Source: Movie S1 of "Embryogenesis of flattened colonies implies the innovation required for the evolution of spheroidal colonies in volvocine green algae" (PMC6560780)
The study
The authors use time-lapse light microscopy and immunofluorescence to follow embryogenesis in two colonial green algae with flat colonies, Gonium pectorale and Tetrabaena socialis, and compare it with that of relatives that form spheroidal colonies.

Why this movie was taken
It gives the anterior view (from the side bearing the mother cell's flagella) of embryogenesis in G. pectorale; a companion movie gives an anterior-lateral view. The strain is 2017-0423-IsgGo1, without any treatment. A single panel shows live material under Nomarski (DIC) optics in natural colour, with no fluorescent marker. Chloroplasts are green; the apical end of each protoplast, opposite the chloroplast, is transparent. One image per minute; the printed clock reads hours:minutes, from 00:00 to 02:08; playback 900x. Scale bar 5 µm. Embryos moved and rotated during filming, so the authors manually adjusted image position and angle; whole-embryo drift or turning is not reliable.

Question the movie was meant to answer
Seen from the anterior side, how does a cell of a vegetative colony divide, and how do the arrangement, shape and orientation of the daughter protoplasts change over time?

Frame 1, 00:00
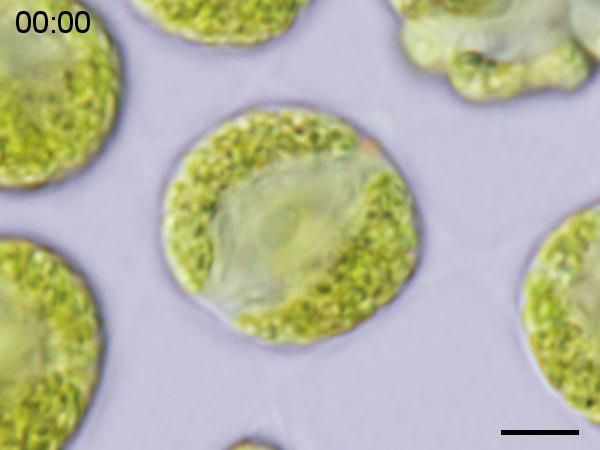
The subject is one cell of a *Gonium pectorale* colony, about 16 µm across and viewed from its flagellar side. In this alga every cell both swims and reproduces. After growing many-fold, a cell normally goes through several rapid rounds of division, usually giving 8 or 16 daughters, with little growth in between. In volvocine embryos, incomplete cytokinesis leaves cytoplasmic bridges that hold the daughter protoplasts in a sheet, which can then bend. The movie asks how these divisions set the protoplasts' arrangement, and how their shape and orientation change to make a flat colony rather than a sphere.

The mother cell is still undivided, with no cleavage furrow and one continuous outline. Its chloroplast, normally cup-shaped, appears here as two thick granular masses flanking a band of clear cytoplasm that reaches the surface at both ends. That could mean the chloroplast is already parting along the coming division plane, or simply that the cup has an uneven rim. The smooth oval body at the centre is probably the nucleus or its nucleolus, and the reddish spot at one end of the band is probably the eyespot. Most neighbouring cells look undivided, but one is already lobed, suggesting that embryogenesis is not strictly synchronous among these cells.

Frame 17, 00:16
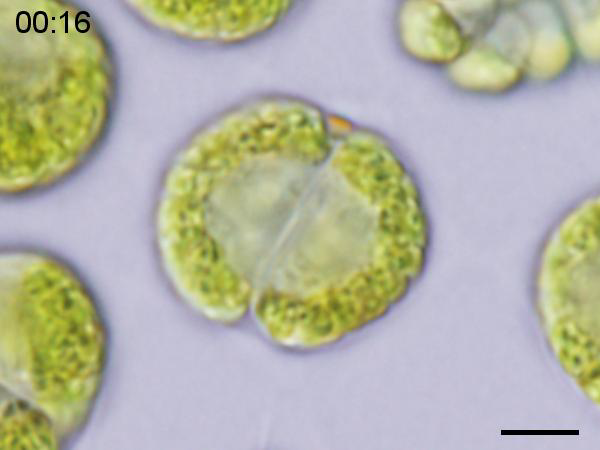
The mother cell has completed mitosis and made its first cleavage, splitting into two roughly equal protoplasts with no obvious growth. The central oval body fades within the first few minutes, as expected if it was a nucleolus dispersing on entry into mitosis. By 00:11–00:13 a faint partition runs between two vague rounded bodies, probably the daughter nuclei. A notch shows first at the end opposite the eyespot, around 00:08–00:11, then one beside the eyespot, and by 00:16 a sharp boundary crosses the clear cytoplasm. In related *Chlamydomonas*, phycoplast microtubules line such a furrow.

The furrow follows the earlier gap in the chloroplast, supporting the idea that the gap marked the division plane. Each daughter now has a chloroplast curving around its outer side, with clear cytoplasm facing its sister. The eyespot remains at the furrow's edge. The daughters stay pressed together within one envelope; any cytoplasmic bridges are not resolved. One neighbour has also begun cleaving, while the lobed one now shows more distinct protoplasts.

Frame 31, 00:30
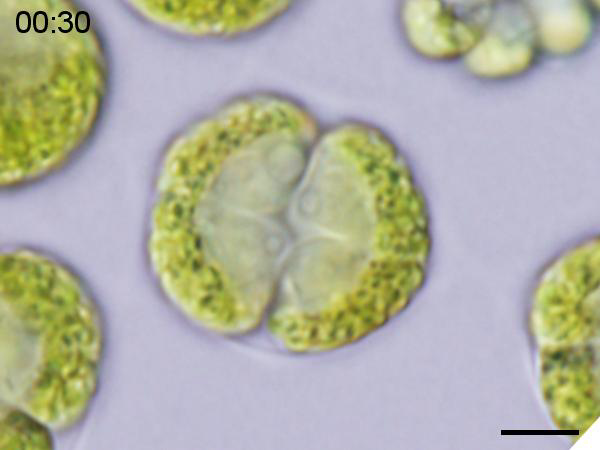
Both daughters are now entering their second cleavage, heading for a four-protoplast embryo, while the outline widens only about 5% (16.6 to 17.4 µm), as the lobes round apart rather than grow much. From 00:16 to 00:25 they mainly separate more distinctly, the notches at both ends of the first furrow deepening. The second mitosis presumably runs in this time, though chromosomes and spindles cannot be resolved. By 00:28 new partitions cross the clear cytoplasm at roughly right angles to the first, nearly together in the two sisters. They begin beside the first furrow and point outward, but each chloroplast still looks continuous and its outer margin barely indented, so cleavage is incomplete. In *Chlamydomonas*, basal bodies and associated microtubules help position such furrows, and something similar probably operates here.

Small round bodies now visible near the centre may be contractile vacuoles. The eyespot ends up at the tip of one daughter, beside the end of the first furrow, and fades to a faint tint, through either disassembly or a focus change. A neighbouring cell now shows a partition across its chloroplast.

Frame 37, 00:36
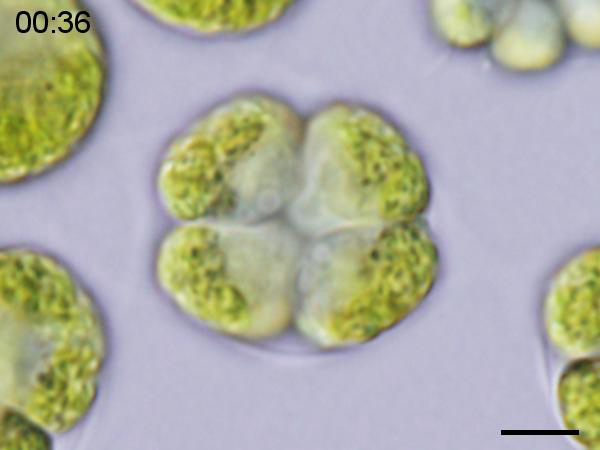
The embryo completes its second cleavage and now has four similar-sized protoplasts arranged in a cross. The new furrows had stalled at the chloroplasts; now an indentation also appears on the outer margin, so each chloroplast is cut between the inner partition and this notch. One sister leads: its outer notch is clear by 00:33, and its chloroplast is split by about 00:35. The other has only a shallow dent until 00:35, then separates by 00:36. So the sisters share timing only loosely, and the final cut takes just a few minutes. Chloroplast division is probably coupled to cytokinesis, giving each daughter one plastid.

Every protoplast keeps its chloroplast outward and its clear apical cytoplasm toward the shared centre, where bridges could hold the four together, though none are resolved. Small round bodies there may still be contractile vacuoles. The partitioned neighbour has likewise separated into two rounded lobes.

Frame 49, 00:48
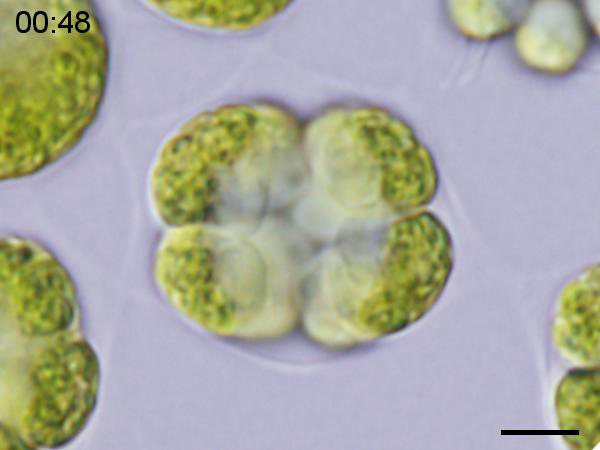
The embryo stays at four protoplasts for most of this interval, probably passing through its third mitosis, and may just be starting the next cleavage. From about 00:44 to 00:46, large oval bodies lie in the clear cytoplasm beside the chloroplasts. They are probably nuclei or the organelle-poor zones around spindles, although a shifting focal plane also changes what is seen there. By 00:48, faint lines and clefts appear near the centre in two diagonally opposite protoplasts. These could be new furrows starting at the apical side, as in the second cleavage, but no chloroplast is cut yet.

Small round bodies come and go: one protoplast shows one at 00:36, and another shows one at 00:38 to 00:39, loses it, and shows one again at 00:43, which fits contractile vacuoles filling and emptying. The four protoplasts stay joined at the centre, with chloroplasts outward, and round up slightly against each other within the mother envelope. An adjacent cell that had a smooth margin is notched by 00:46 and clearly two-lobed by 00:48, so colony mates keep dividing on their own schedules. The most advanced neighbour, already lobed at the start, has from about 00:39 two thin straight projections some 3 µm long, probably new daughter flagella.

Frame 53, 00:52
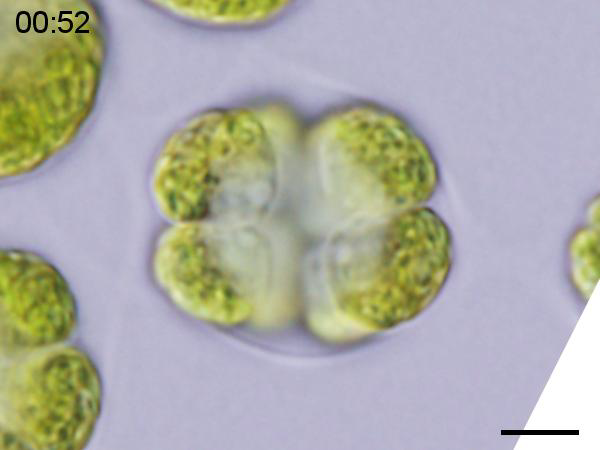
The four protoplasts are probably now in their third cleavage, heading for eight. The lines first suspected in two diagonally opposite protoplasts persist, and by 00:51 to 00:52 curved boundaries also show in the other two. They are clearest in the pair where each sets off a pale portion beside the first furrow from an outer portion holding most of the visible chloroplast. These boundaries lie in the clear apical cytoplasm and no new notch indents the outer margin, so cleavage again seems to start apically, with the final cut still to come.

The pale portions stay blurred while their partners are sharp. They were already out of focus before these boundaries appeared, so the sheet probably spanned some depth at the four-protoplast stage, and the third cleavage now separates parts lying at different levels; focus shifts also contribute. Rounded bodies, some with a smaller body inside, appear beside the chloroplasts from 00:50. They may be re-formed nuclei with nucleoli, but contractile vacuoles are also possible. The embryo's overall size and its four-lobed outline hardly change, as expected for division without growth.

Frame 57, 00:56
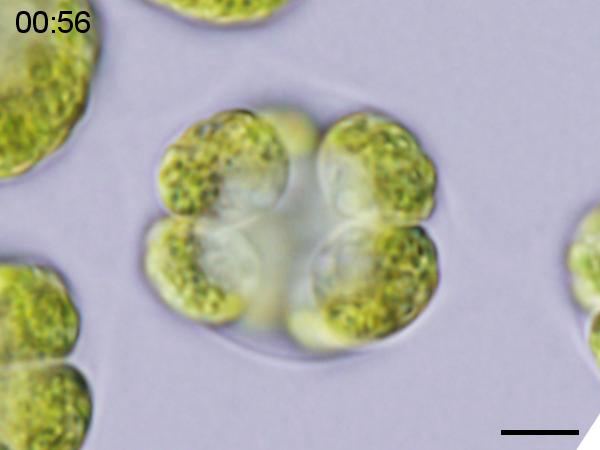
The third cleavage advances, and the embryo is probably at or near eight protoplasts. The four sharp bodies gain smoother, rounder apical boundaries toward the centre, fitting new plasma membranes sealing off one daughter from each parent. The out-of-focus portions beside three of them still carry chloroplast colour, so these are probably sisters with their own share of plastid. By 00:56 one forms a distinct lobe beside its partner. The fourth parent's sister is not clear, so a full count of eight cannot be made in this plane, nor can complete separation of every chloroplast.

The persistent blur of the sisters beside sharp partners supports a difference in depth, so the sheet is probably not flat at this stage. In one protoplast the chloroplast forms a continuous arch, and the new boundary lies along that protoplast's inner side, so the plastid share kept by this daughter is not being cut again yet. Total embryo size barely changes.

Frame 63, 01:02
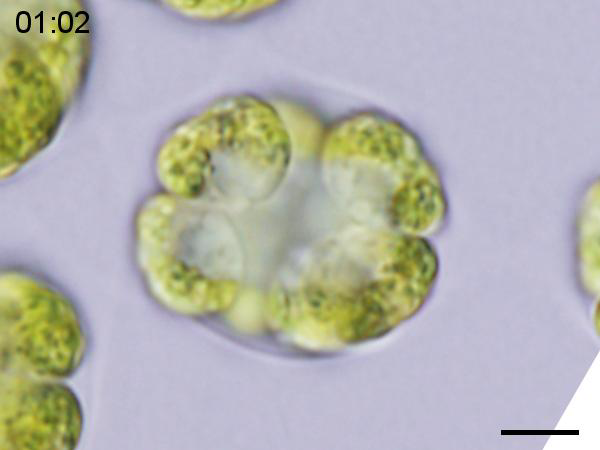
The embryo moves past the eight-protoplast transition, and at least one protoplast is now splitting its chloroplast. In the protoplast whose sister has not been found, the chloroplast's outer margin is smooth until about 00:58. It dents by 00:59 to 01:00, and two separate plastid lobes flank a pale gap by 01:02. This could be a lagging third cleavage, precisely because that sister was never found. But the timing, roughly 10 to 15 minutes after the third furrows appeared, also fits an early fourth cleavage toward sixteen. Shallower dents in the two protoplasts across the embryo weakly favour the latter, though no complete partition shows there.

The protoplast beside this leader loses its sharp apical boundary after 01:00 as its blurred sister comes into clearer view, probably because the embryo tilts or the sheet shifts in depth, so this cannot be read as fusion. The protoplasts still face their clear apical cytoplasm toward the shared centre, chloroplasts outward, so their orientation has not changed.

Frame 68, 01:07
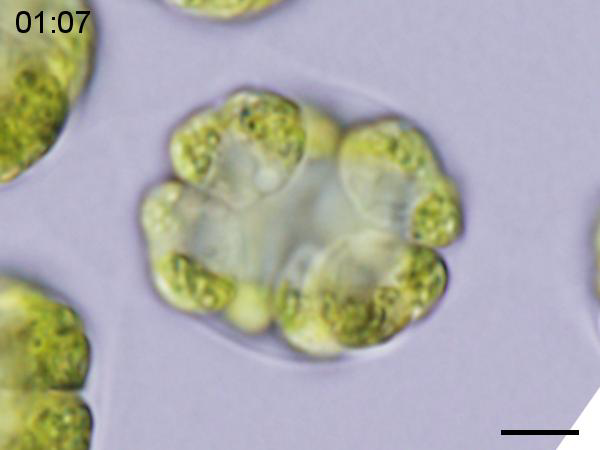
The four sharply seen protoplasts are now all dividing their chloroplasts, so the embryo is most likely in its fourth cleavage, heading for sixteen. The leader, already two-lobed at 01:02, keeps its pale gap, and short dark lines inside it beside the smaller plastid lobe are probably part of the new furrow. In the two protoplasts across the embryo, plastid arches that were nearly continuous part into two lobes by about 01:05 to 01:07, with an outer notch clear in one. The fourth lags: its plastid is thinned and paler between two denser masses, with only a slight outer dent. Near-simultaneous splitting argues against the leader being just a late third cleavage, although its own sister is still not identified.

The laggard's rounded apical boundary returns by 01:05, beside a sister with its own plastid and clear cytoplasm, confirming that its earlier loss was not fusion. The other visible sisters remain blurred and show no furrows, so whether they divide in step is unknown. Chloroplasts stay outward and apices inward.

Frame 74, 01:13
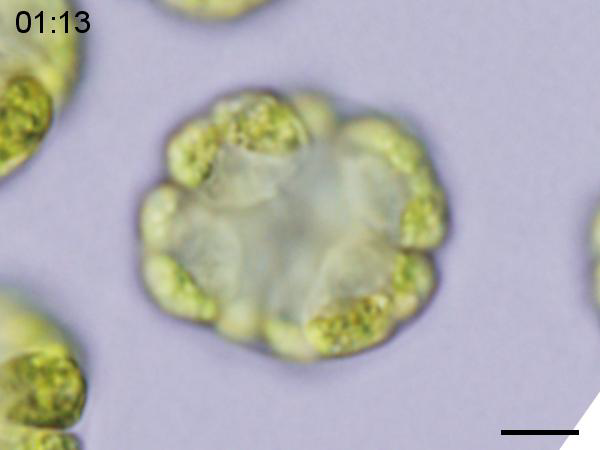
The fourth cleavage nears completion, and the embryo is probably settling as a bowl of up to sixteen protoplasts. About eleven chloroplast-bearing lobes now ring its edge. A 16-cell *Gonium* colony typically has twelve outer cells and four inner ones, so the rest may lie deeper, under the clear centre, though none are resolved there.

The laggard catches up: from 01:09 its plastid is increasingly interrupted by a pale zone, and an outer dent deepens beside it, marking off a smaller lobe by 01:13. The leader's dark furrow lines fade after 01:09 and its plastid gap looks greener; focus is shifting, so this is not rejoining. The previously blurred sisters remain small pale lobes, with no division seen.

Every visible plastid still lies outward, forming a thin peripheral band around clear apical cytoplasm. This fits a sheet whose apical ends line a concave side, but one view cannot prove its curvature. The neighbour beyond the leading sister pair also shows a newly distinct, rounded protoplast.

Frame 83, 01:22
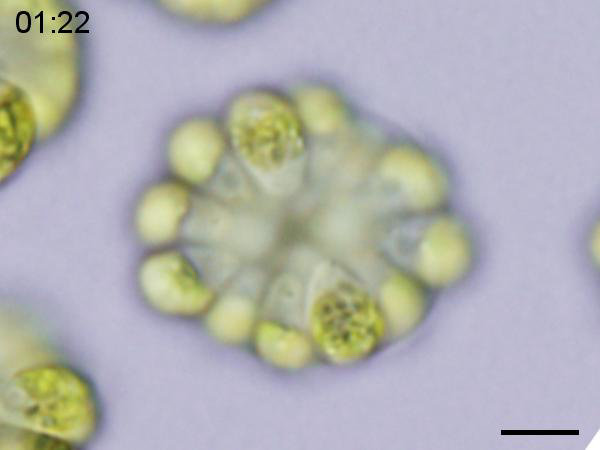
The embryo finishes the visible part of its fourth cleavage, and its protoplasts now take on individual shapes. On the lagging flank, plastid regions still joined at 01:16 are two lobes by 01:18, and a dark boundary runs inward between them by 01:20. About eleven lobes ring the edge; a gap holding only blurred material may hide a twelfth. The inner protoplasts remain unresolved, so sixteen is still inferred.

From about 01:18 the protoplasts change from broad blocks to radial wedges or teardrops. Their chloroplasts compact from thin crescents into rounded masses bulging outward, while their clear apices narrow and converge on the centre. Orientation is unchanged, and the converging apices strengthen the bowl reading, although tilt contributes. Cortical cytoskeleton probably drives the tapering, with bridges perhaps anchoring the apices. Small bodies with a central dot in some apices are probably re-formed nuclei with nucleoli. A thin line spanning the gap is probably the mother envelope, exposed as the protoplasts round up.

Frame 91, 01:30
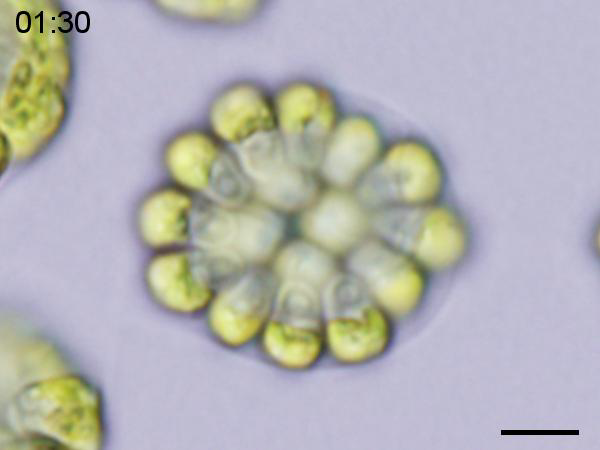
The embryo now shows its full sixteen-protoplast plan, twelve outer cells around four inner ones, so the count inferred earlier is visible. The twelfth outer protoplast, hidden in the gap at 01:22, emerges from about 01:25 and is a distinct rounded body by 01:30. Over the same minutes the inner four separate from the central blur, leaving a small dark space between them. No new furrow appears, so division has probably ended.

The outer protoplasts also become more uniform. In the two that showed broad granular plastid faces at 01:22, the chloroplast draws back to the outer half by about 01:26, leaving a sharp border with the clear apex. These cells are probably tilting to lie more radially, though the focal plane shifts too. Concentric oval bodies in several apices strengthen the reading of nuclei with nucleoli. Chloroplasts in the ring still point outward, while the inner cells look pale, probably seen through their apices, as expected for a bowl opening toward the mother's anterior.

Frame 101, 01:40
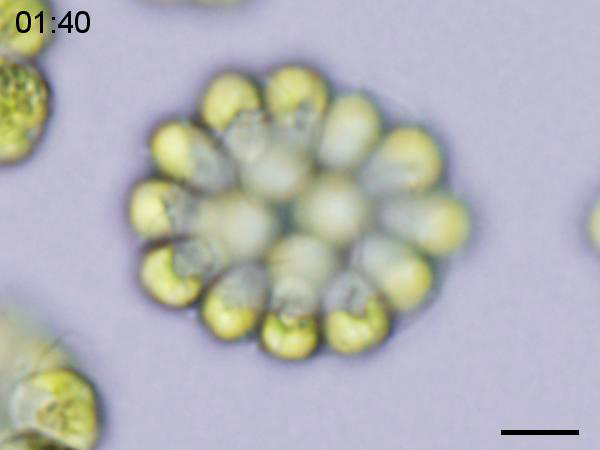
The embryo has finished dividing and is holding its twelve-plus-four arrangement while its outer protoplasts change shape. No new furrow appears. Several outer cells go from a round chloroplast lobe with a narrow clear apex to a smoother oval, most clearly on the flank away from the exposed envelope, where the clear half broadens. This probably reflects relaxation or rearrangement of cortical cytoskeleton after cleavage, although focus drift also softens outlines.

The ring looks only a few percent wider, which could be slight opening of the bowl, flattening or tilt. In *Gonium*, such a bowl is known to undergo partial inversion, but that is not established here: chloroplasts still face outward and apices inward. The inner four stay grouped around the small central space but become blurrier, consistent with lying deeper. The concentric nuclear bodies also become harder to see, probably because of focus. A neighbouring embryo or cell, previously one long granular mass in view, now shows two rounded lobes, though it also shifts position.

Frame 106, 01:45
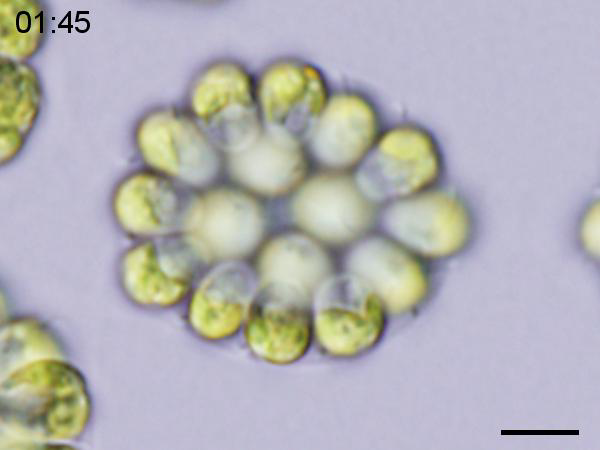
The embryo keeps its twelve-plus-four arrangement without further division, and the cup goes on widening, its long axis growing from about 22 to 23 µm. The outer apices are now rounded domes, several with outlines overlapping the inner cells, so the two tiers still lie at different depths and curvature persists. The inner four also become better defined, with clearer gaps around the central space, though much of this sharpening comes with a focus change at 01:45. Slow opening of the bowl would explain the widening, but chloroplasts still face outward and apices inward: inversion is not yet evident.

A reddish spot marks the outer flank of one outer chloroplast. It can be traced as a faint tint from about 01:30 and is distinct by 01:45. No other daughter shows a comparable spot, and this cell lies beside the end of the first furrow, where the mother's eyespot sat, so it has probably inherited that eyespot; the spot was not followed continuously through cleavage. In *Chlamydomonas* the eyespot is not inherited but forms anew (PMC3276157), so new assembly remains possible.

Short thin projections at the outer margin by 01:43 to 01:45 could be emerging flagella reaching over the rim, or material on the mother envelope; their attachment cannot be seen.

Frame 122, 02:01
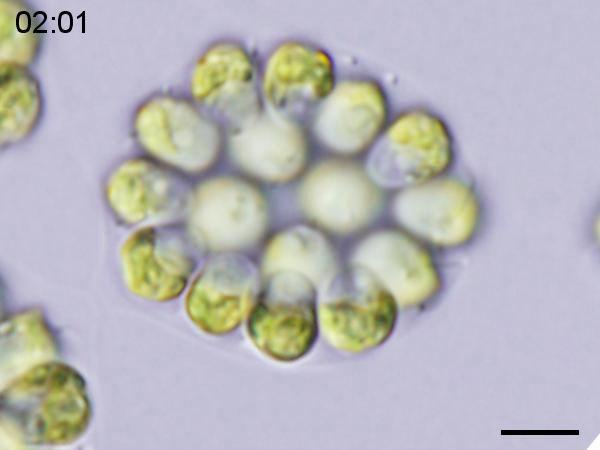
The sixteen protoplasts keep their twelve-plus-four plan and the cup expands gradually, with no further division. The ring widens about 5%, from roughly 23 to 24 µm, mostly by 01:53. Notches between several outer cells deepen, their apices stand further apart, and the central space among the inner four opens slightly. Partial flattening of the bowl or early deposition of extracellular matrix between daughters would explain this, though tilt could contribute. Chloroplasts still face outward with rounded ends, and outer cells overlap inner ones, so a full inversion is not seen.

Cells continue to take on individual character. The single eyespot stays put in its outer chloroplast; it looks strongest near 01:56 and weaker by 02:01, so its intensity follows focus and does not show pigment being added. Two flanking cells become more angular, perhaps shaped by contacts or early wall formation.

Small dots sit just off several outer cells, inside the faint mother envelope, where thin projections appeared earlier. Thin fibres crossing the focal plane would look like this, so they may be new flagella, but granules in the envelope remain possible.

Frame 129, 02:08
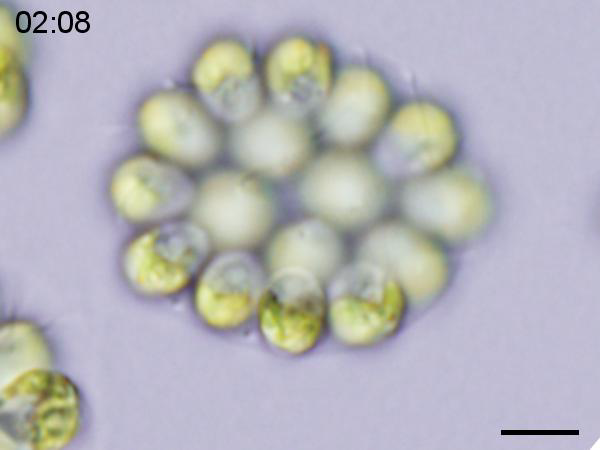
The sixteen protoplasts hold their twelve-plus-four arrangement and do not divide again, so the recording ends with the embryo patterned but still inside its envelope. The spreading slows but does not clearly stop: the ring is about 1% wider at 02:06 than at 02:01. The inner four and the cells on one flank blur, mainly at 02:07 to 02:08, because of a focus or tilt change, not loss of cell boundaries.

Some outer cells now show their internal layout better: the chloroplast wraps one side as a partial cup, and a rounded body, probably the nucleus, sits in the clear apex of several cells. Outer chloroplasts still face outward. In *Gonium* the concave sheet is known to flatten and then become slightly convex (PMC5062935), so these cells presumably still have to reorient; the movie stops before showing it.

As the focus shifts at 02:07 to 02:08, several of the dots beside the outer cells are replaced by fine lines, and one line appears to run across a cell out to a tip near the envelope. This fits new daughter flagella extending over the rim inside the mother envelope, although their bases are not resolved. The eyespot dims with focus, not necessarily with pigment loss.

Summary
A *Gonium* cell acts as its own germline: it cuts its cytoplasm by repeated cleavage within the mother envelope, its outline widening only from 16 to about 18 µm by 00:56, and its daughters stay grouped as a sheet. The first cleavage passes between two chloroplast masses and is complete by 00:16. The second, roughly perpendicular, gives four protoplasts by 00:36. The third appears around 00:48–00:56, although eight could not be counted. Plastids split in a fourth round from about 01:00 to 01:20, and by 01:30 twelve outer protoplasts surround four inner ones. Cytoplasmic bridges are known to hold such embryos together in *Gonium* and relatives (PMC3859500); none are resolved here. The protoplasts then stop dividing, and their shapes change from blocks to wedges (from about 01:18) to smoother ovals (by 01:40). From 01:30 to 02:06 the cup expands gradually, from about 21 to 24.5 µm (roughly 15%), fastest before 01:53, and the outer apices move apart; tilt and focus contribute. One outer cell alone carries a clear eyespot, traceable from about 01:30 and probably inherited from the mother. Thin lines and dots beside outer cells from about 01:43 are probably, but not certainly, new flagella.

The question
The movie answers this partly. Arrangement is clear: two protoplasts (00:16), a four-part cross (00:36–00:48), then twelve outer and four inner protoplasts (01:30–02:08). The eight-protoplast stage and the inner cells' ancestry are hidden by depth (00:52–01:13). Shape is fairly clear: broad blocks at 01:07, tapered wedges by 01:22–01:30, rounded ovals by 02:08. The taper is at the apical ends; chloroplast ends stay rounded, unlike the conical basal ends described during inversion in some relatives (PMC5062935). Visible orientation is steady: outer protoplasts keep chloroplasts outward and clear apices toward the centre from 00:36 to the end, while the pale inner four are probably seen apex-on. This fits a bowl concave toward the mother's anterior; the companion lateral view of another embryo shows such a cup before cleavage ends and a more open sheet later. A single view cannot measure curvature, and neither full inversion nor final flattening is shown.

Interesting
1. The clear apical cytoplasm partitions before the chloroplast is cut, most clearly in the second cleavage (00:28–00:36). The plastid may be a late checkpoint or simply the last obstacle to the furrow. The order is fairly certain for that round; the cause is unknown. Imaging microtubules, membrane and plastid-division protein FtsZ, and blocking plastid division, would test this.

2. Sister protoplasts differ by minutes in cutting their plastids (00:33–00:36, 01:02–01:13), and colony mates are at different stages. Local timers may run with only loose coupling. Asynchrony is clear among the visible cells. Tracking nuclei in three dimensions, with bridges imaged or cut, would show whether bridges coordinate sisters.

3. The cup expands after cleavage while outer chloroplasts still face outward, and neighbouring apices separate. Bowl opening, matrix deposition, cell swelling or tilt could contribute; the widening is well supported, its cause is not. Three-dimensional imaging of volume and curvature, with matrix labelling and cytoskeletal inhibitors, would separate these.

4. Only one daughter shows a clear eyespot, on the flank that bore the mother's, and a hatched colony in a companion movie also has one cell with a conspicuously large one. One daughter may keep the old eyespot while the others build their own, unlike *Chlamydomonas*, where it forms anew (PMC3276157). Continuous tracking of the pigment spot through cleavage would test this.

